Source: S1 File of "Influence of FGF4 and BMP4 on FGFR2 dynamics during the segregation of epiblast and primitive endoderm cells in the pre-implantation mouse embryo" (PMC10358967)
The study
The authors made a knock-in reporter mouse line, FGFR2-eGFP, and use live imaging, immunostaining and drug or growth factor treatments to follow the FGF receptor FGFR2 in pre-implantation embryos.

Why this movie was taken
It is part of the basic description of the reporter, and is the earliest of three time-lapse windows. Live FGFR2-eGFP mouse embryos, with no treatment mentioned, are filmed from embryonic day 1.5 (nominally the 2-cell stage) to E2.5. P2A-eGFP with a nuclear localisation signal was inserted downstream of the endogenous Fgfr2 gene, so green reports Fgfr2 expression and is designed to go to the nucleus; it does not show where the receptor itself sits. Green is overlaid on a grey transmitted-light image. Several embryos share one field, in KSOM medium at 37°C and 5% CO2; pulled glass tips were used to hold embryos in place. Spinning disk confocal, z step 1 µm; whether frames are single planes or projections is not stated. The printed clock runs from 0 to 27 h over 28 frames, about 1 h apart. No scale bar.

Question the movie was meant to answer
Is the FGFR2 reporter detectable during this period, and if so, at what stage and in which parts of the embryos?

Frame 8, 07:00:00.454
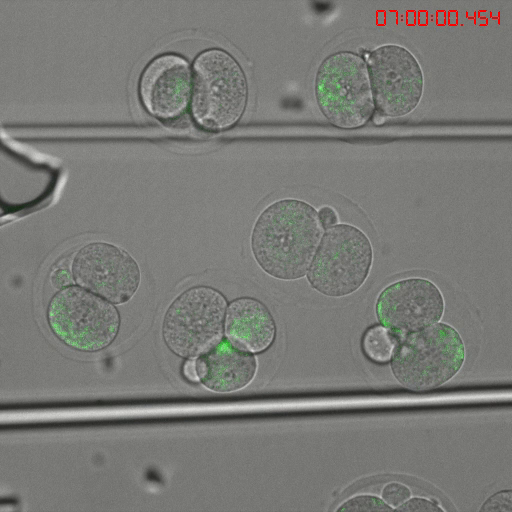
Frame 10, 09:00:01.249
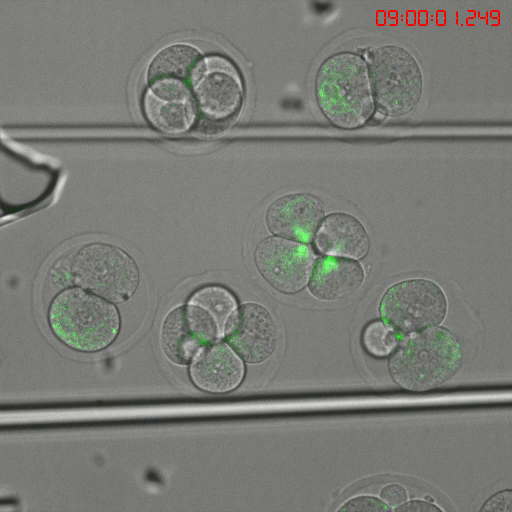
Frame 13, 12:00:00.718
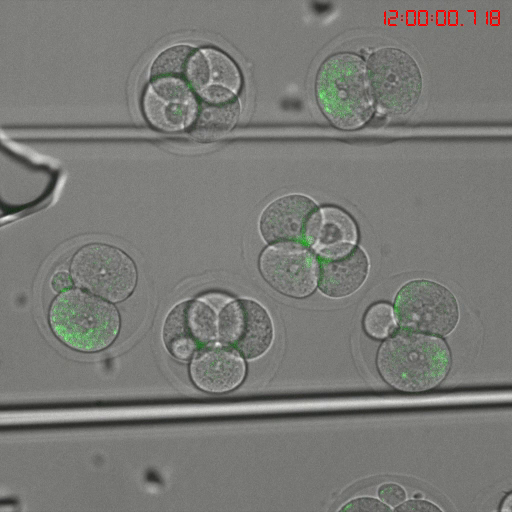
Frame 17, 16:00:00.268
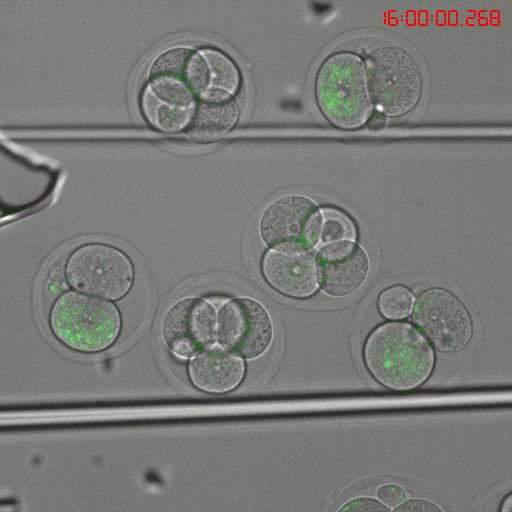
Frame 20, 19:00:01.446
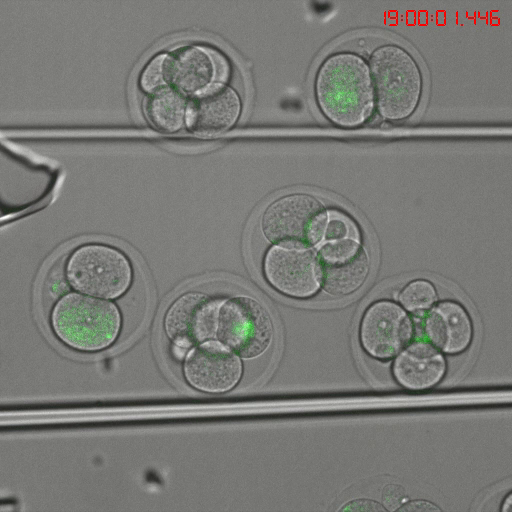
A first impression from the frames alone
After division the signal collects at the embryo-facing end of the cleavage plane, not evenly along it. Seen: in the central embryo at frame 10, the two new pairs each carry a bright patch at the inner end of their cleavage plane, so the patches face each other near the embryo's middle. Below centre at frame 8, the patch is a wedge where both daughters meet their undivided sister. The swollen-sphere embryo has a patch at a similar inner corner. Simple packing by the furrow would not favour one end. Inference: the furrow may close eccentrically toward the interior, or organelles may follow an inside-outside bias well before the polarity usually described at the 8-cell stage. Established: post-mitotic microtubule bridges linking sister cells in early mouse embryos organise transport and are a plausible gathering site.

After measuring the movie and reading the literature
Post-division glow sometimes lies toward the embryo centre
In the three new cell boundaries that could be seen edge-on, in two mouse embryos, a faint green glow gathered near the embryo's middle just after division; other divisions showed it centrally, slightly outward or not at all, and nothing in the movie shows why.

The tests that would settle the cause cannot be run on this file. It has no furrow, midbody or organelle marker, no separate green channel, hourly frames and no wild-type embryos. What can be checked is whether a patch exists and where it lies in projection.

In five embryos, ten blastomeres divide from the 2-cell to the 4-cell stage. Seven of ten divisions show a compact bright patch by the new boundary. The second divisions of the upper-left and below-centre embryos do not, under a test that finds the clear cases, and by eye neither does the swollen-sphere embryo's. Three planes are seen nearly edge-on, in two embryos, and in all three the patch is nearer the inner end, at 0.26-0.29. This holds across thresholds and box widths (0.16-0.32). Among all seven patches, four are securely inner, two are uncertain (upper-left f7, swollen-sphere f18), and one, upper-right f22, is central (0.52). A 4-to-8-cell division lies slightly outward. The inner end is therefore frequent here, not a rule.

The overlay weakens the case. Green behaves roughly as the larger of grey and fluorescence, so it shows best in dark places. Dark grey alone is also weighted inward in the three edge-on planes (0.29-0.40). Still, the patches are real brightening: peaks climb from 162-168 just before division to 215-250 after, and few pixels could hide an equal patch elsewhere. Before division the same boxes give 0.62, 0.54 and 0.41, so the inward shift is clear in two planes and smaller in the third.

The signal is cytoplasmic around a dark nucleus, unlike the nuclear reporter, which the paper dates to the late 8-cell stage. I infer autofluorescence, possibly mitochondrial FAD, gathering near a furrow as mitochondria do in mammalian cells. An off-centre furrow is also precedented: in the C. elegans AB cell the midzone is swept against a neighbour. Against a simple shared midbody cluster, five of seven patches lie mostly in one daughter and one persists for hours.

The paper does not report the patches. Fig 1 begins at 8 cells, Fig 4 shows blastocyst stages, and the other movies start later. What remains new is small: an inner position of unidentified fluorescence in three planes of two embryos. An early inside-outside polarity is neither shown nor excluded. Minute-scale 3D imaging of wild-type embryos with membrane, tubulin and mitochondrial labels, plus isolated blastomeres, would decide it.

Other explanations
(a) Display, overlap and focus make most of the inward bias (about 35%). For: max-like overlay; dark-grey weighting of 0.29-0.40 in the edge-on planes matches the patch positions; unknown whether frames are sections or projections. Against: peaks of 215-250 far exceed pre-division peaks in the same boxes (162-168), and few pixels are bright enough to hide an outer patch.
(b) Genuine inside-outside organelle bias before the 8-cell stage (about 10%). For: 3 of 3 edge-on planes, 2 embryos. Against: central upper-right f22, outward central f21, 3 of 10 divisions without a patch, mostly one-sided patches. Isolated-blastomere and 3D tests not possible here.
(c) Reporter eGFP trapped at division (about 5%). For: the line carries eGFP. Against: non-nuclear before division, reported only from late 8-cell, no green at the start of S2, though display gain may differ.

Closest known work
PMC6983721 (opened), nearest for position: in the C. elegans AB cell the furrow ingresses from the outer surface until it contacts the neighbour EMS and sweeps the midzone towards it. Same: division ending off-centre, toward a neighbour. Differs: worm, midbody markers, reproducible.
PMC3749163 (opened), nearest for material: mitochondria are recruited to the furrow until cytokinesis ends in mammalian cell lines. Differs: no embryo, no inner end in the passages read.
PMC12339001 (opened): mouse zygote furrow constricts a mitochondrial ring; mitochondria then disperse. Differs: first division, no neighbour.
PMC3089780 (opened): a glycolipid gathers at furrows and new interfaces in live mouse embryos, then evens out. Differs: membrane lipid.
PMC10739996 (opened): 488 nm contrast in embryos attributed to mitochondrial FAD.
Left as new: only an inner position of unidentified fluorescence in 3 edge-on mouse planes. The mouse microtubule bridge cited by the first reader was not retrieved.

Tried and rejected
Whole finding as display artefact: not accepted for compact patches (peaks rise to 215-250), likely for rim arcs. Dark-grey control: came out against a clean reading, since darkness is inner-weighted too. Generality: rejected by upper-right f22, central f21 and the divisions without a patch. Pre-division control: supports a shift in 2 of 3 edge-on planes, weaker in the third. Statistics against uniform position: not done; planes are few, hand-placed and non-independent. Not runnable: wild-type control, separate green channel, 3D, minute-scale timing, isolated blastomeres.

